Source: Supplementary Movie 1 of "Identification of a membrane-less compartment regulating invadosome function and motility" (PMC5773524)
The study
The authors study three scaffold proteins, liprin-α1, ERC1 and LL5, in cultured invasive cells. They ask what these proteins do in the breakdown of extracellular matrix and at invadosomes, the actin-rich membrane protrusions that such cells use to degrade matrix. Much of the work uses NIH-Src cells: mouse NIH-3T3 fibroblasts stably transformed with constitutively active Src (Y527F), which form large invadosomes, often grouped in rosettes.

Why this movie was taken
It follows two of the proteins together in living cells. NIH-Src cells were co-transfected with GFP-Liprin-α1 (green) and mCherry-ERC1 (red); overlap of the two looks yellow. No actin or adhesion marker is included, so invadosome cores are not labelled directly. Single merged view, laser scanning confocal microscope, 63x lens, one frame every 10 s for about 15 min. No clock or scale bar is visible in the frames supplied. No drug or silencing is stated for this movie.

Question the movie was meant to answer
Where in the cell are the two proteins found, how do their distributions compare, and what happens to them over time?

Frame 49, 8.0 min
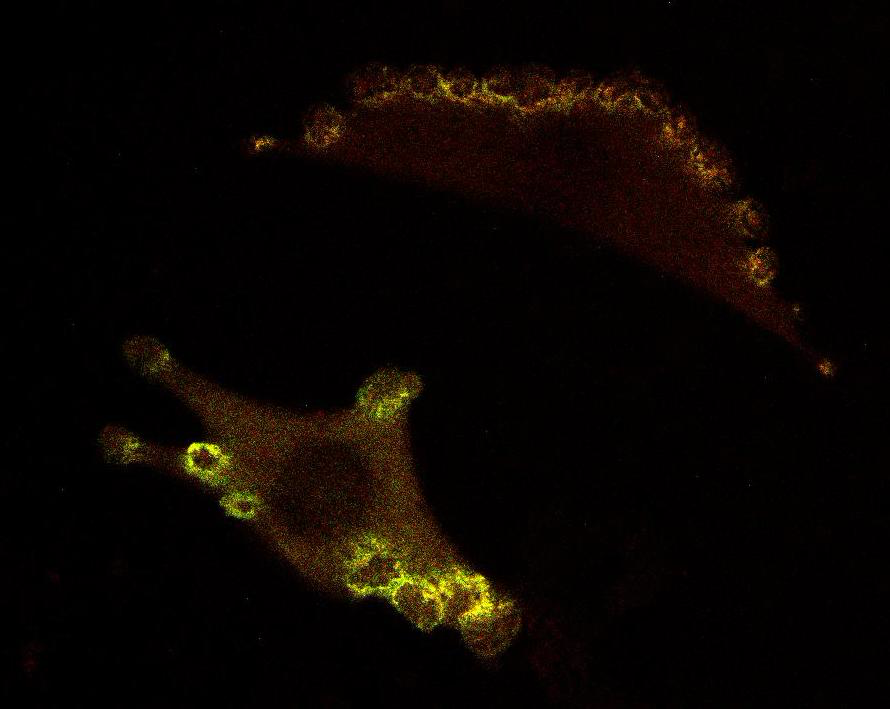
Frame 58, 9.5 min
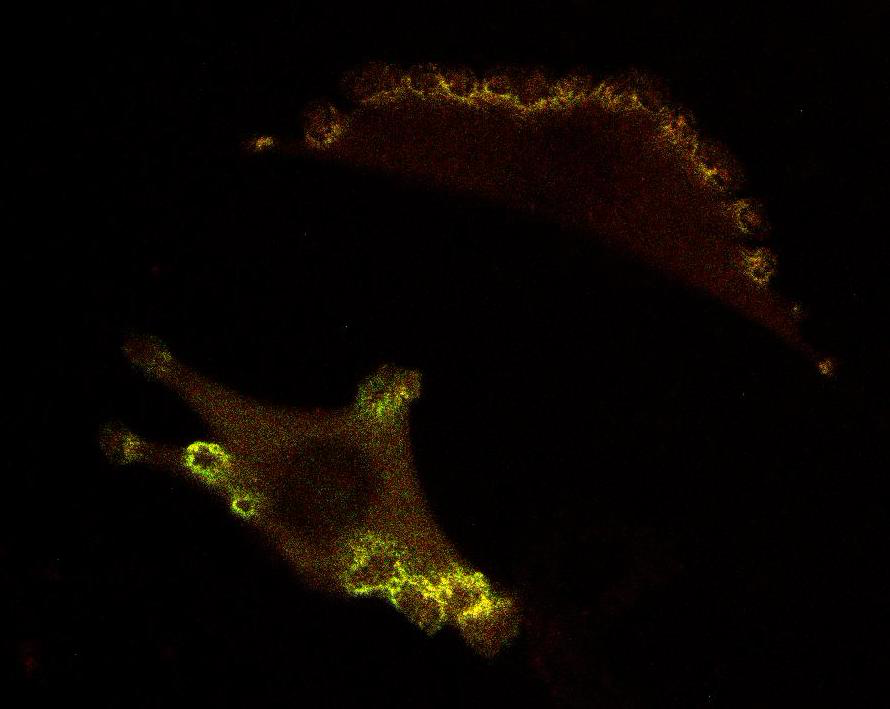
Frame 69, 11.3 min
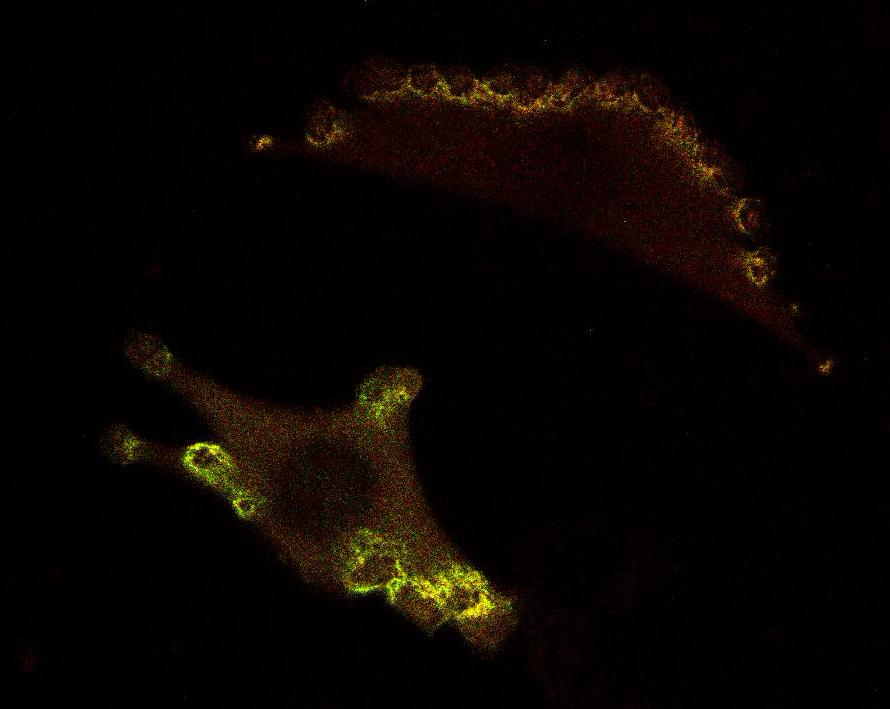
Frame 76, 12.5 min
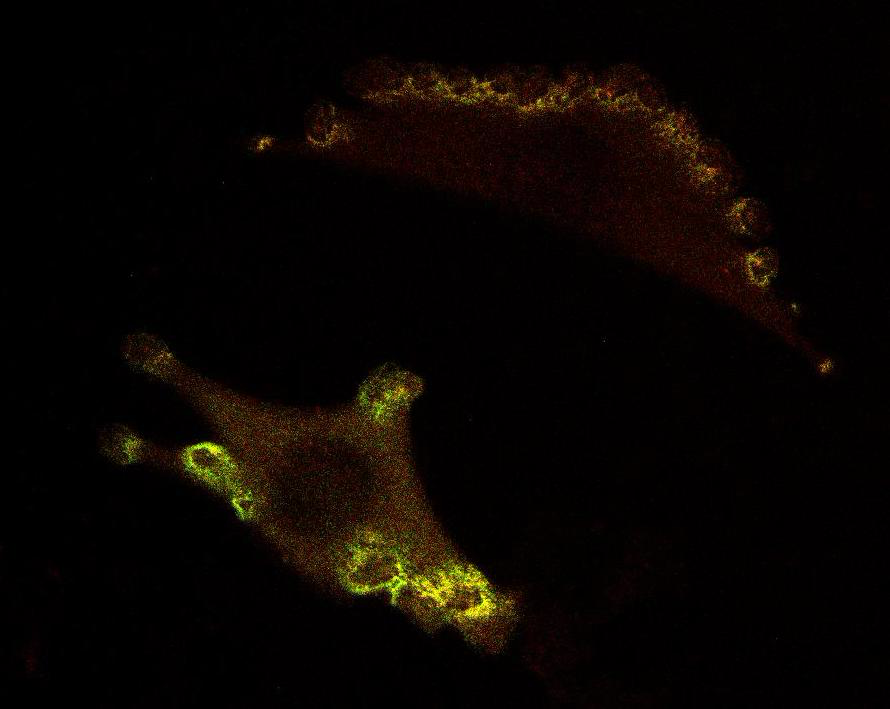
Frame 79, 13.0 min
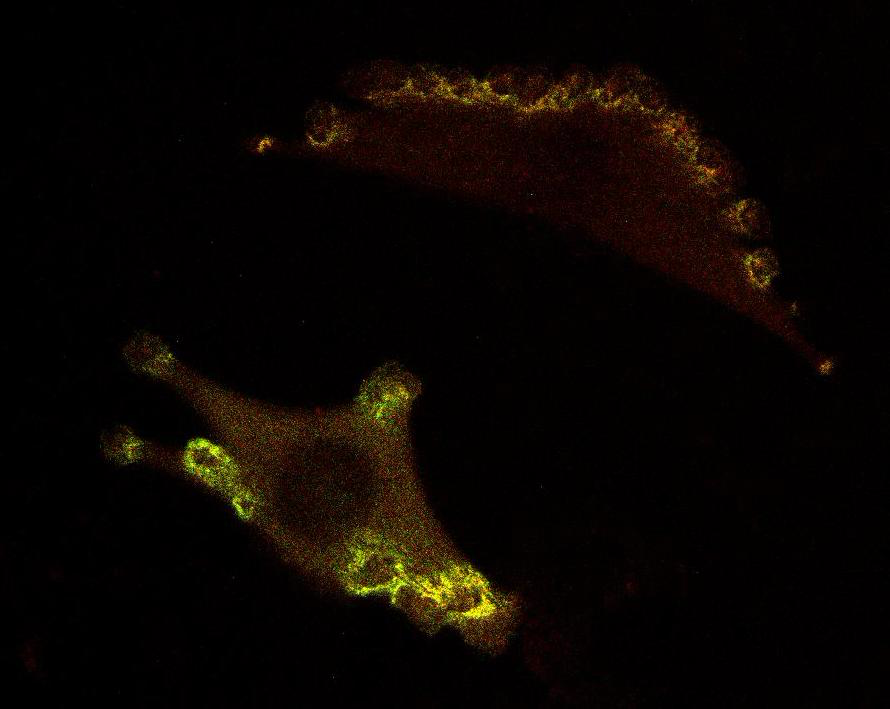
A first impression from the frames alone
A closed scaffold loop opens toward the cell edge and stays open, while its inner walls and one short spur persist. Seen: the middle hollow is fully outlined until about 8 min. Its edge-facing rim then fades, mostly by about 10 min, and does not return by 14.5 min. Its membrane lobe remains, and a bright spur stays at the wall shared with the first hollow. Both proteins leave together. The loss lasts minutes and is confined to one segment of one loop, so a whole-cell focus shift does not explain it easily. Known: NIH-Src rosettes can last hours. Inference: liprin-α1/ERC1 may be held separately on each side of an invadosome, so that one side can be dismantled while the cell-body side, where vesicles and microtubules arrive, remains. Alternatively, part of the rosette dissolved, or the outer membrane lifted from the focal plane.

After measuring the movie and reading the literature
Scaffold loop around an invadosome opens outward
In one Src-transformed mouse cell, two scaffold proteins that outlined an invasive structure left its outer edge together over about five minutes while staying bright on the side facing the cell body, a before-and-after change that the paper's own figure already shows.

Invadosome rosettes in Src-transformed fibroblasts appear in this movie as dark hollows surrounded by the scaffolds liprin-α1 and ERC1. The finding says one hollow loses its edge-facing outline while its inner walls stay. No actin, microtubule or vesicle marker and no z-stack is available, so its mechanism cannot be tested here.

The loss itself is real, in one hollow of one cell. Just inside the lobe edge, ERC1 fell from 73 to 44 and liprin-α1 from 66 to 29, half lost by frames 56-58 and nine tenths by frames 73-74. The two fell together (r = 0.98). The neighbouring rim, cell body and lobe area held steady, so bleaching and field drift do not explain it. Local lifting of the membrane is not excluded: the edge dims gradually, and a 1 px shift occurs at about the same time.

Three results limit the claim. Among 17 edge windows in both cells, only this one loses its rim clearly; one more is a weak candidate. The inner walls persist only in part: the outer section of the wall shared with the third hollow fades too, beginning earlier, so remodelling of the rosettes is a serious rival. And the rim was already changing before the loss.

Movie 2, with ERC1 and actin, gives slim support for scaffold leaving while actin stays: in 1 of 4 rosettes followed, a small outer ERC1 patch nearly vanished by 14 min while cores and body-side ERC1 remained. ERC1 also faded inside the cell there, and another lobe keeps strong outer ERC1.

The source paper already displays the event. Fig. 2A-C is this cell turned by a quarter turn; the arc is there at t = 0 and gone at 15 min, marked as early-only for both proteins. The text calls the proteins dynamic, and ERC1 recovers from bleaching with a half-time of 40 s. Fixed cells show complete and partial rings. The same group stated earlier that structures of these proteins at migrating edges disappear when protrusion stops, and rosettes in such cells remodel and divide.

I read this as ordinary turnover of a known compartment, plotted though not described in the source. What is left is one event's time course and an unproven hint that the outer side is less stable, which needs many rosettes with actin labelled in the same cell.

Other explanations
1. The rosette itself remodelled (moved, partly dissolved, or middle and third rosettes began to merge), and the scaffold followed, about 23%. For: the outer part of the wall between the two hollows also faded, and rosettes move and reorganise in movies 2 and 3. Against: lobe area steady. Cannot be excluded without actin.
2. The outer membrane lifted or thinned out of the confocal plane, about 15%. For: the edge profile dims gradually to below the lobe interior, and an image shift of about 1 px occurs around frames 53-62. Against: lobe outline stays; the lobe interior 9-14 px deep rises from 60 to about 73 red (returning to 63 at the end); green falls more than red; nearby rim does not fade.
3. Bleaching, whole-field focus or display scaling, about 2%. Against: stable cell body and neighbouring rim, saturation below 0.5% of pixels.
4. Separately held sides with body-side sparing by vesicles or microtubules: not tested here. Movie 2 includes a lobe with outer ERC1, against a general rule.

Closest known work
Nearest: PMC5773524 (source, opened): same cell, same end-points plotted for both proteins; what is left is only the time course and the one-sided description. PMC5034239 (opened): its introduction says liprin-α1, ERC1 and LL5 structures at the front of migrating cells are polarised, dynamic and disappear when protrusion halts; same joint loss from an edge, but in migrating cells, not around rosettes. PMC5765046 (opened): Src-fibroblast rosettes live for a median of 204 min and divide through a concave stage; bears on the remodelling rival, no scaffold proteins. PMC6753080 (abstract only): ERC1 forms liquid-like condensates hosting partners. PMC4995097 (abstract only): KANK1 recruits LL5β/liprin complexes to focal adhesions.

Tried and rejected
Bleaching, field drift, saturation and global focus were measured and rejected as the main cause. A survey of 17 edge windows did not show outward opening to be general: 1 clear, 1 weak, 15 not, several of which rose. A second, reversible opening in the third hollow was looked for: the averaged frames suggest it, but a fixed box hardly changed (104.7 to 107.1 red, 77 to 96 green), so I do not claim it. An upper-left-lobe control had too few pixels; a first lone-ring window and first polar map failed.

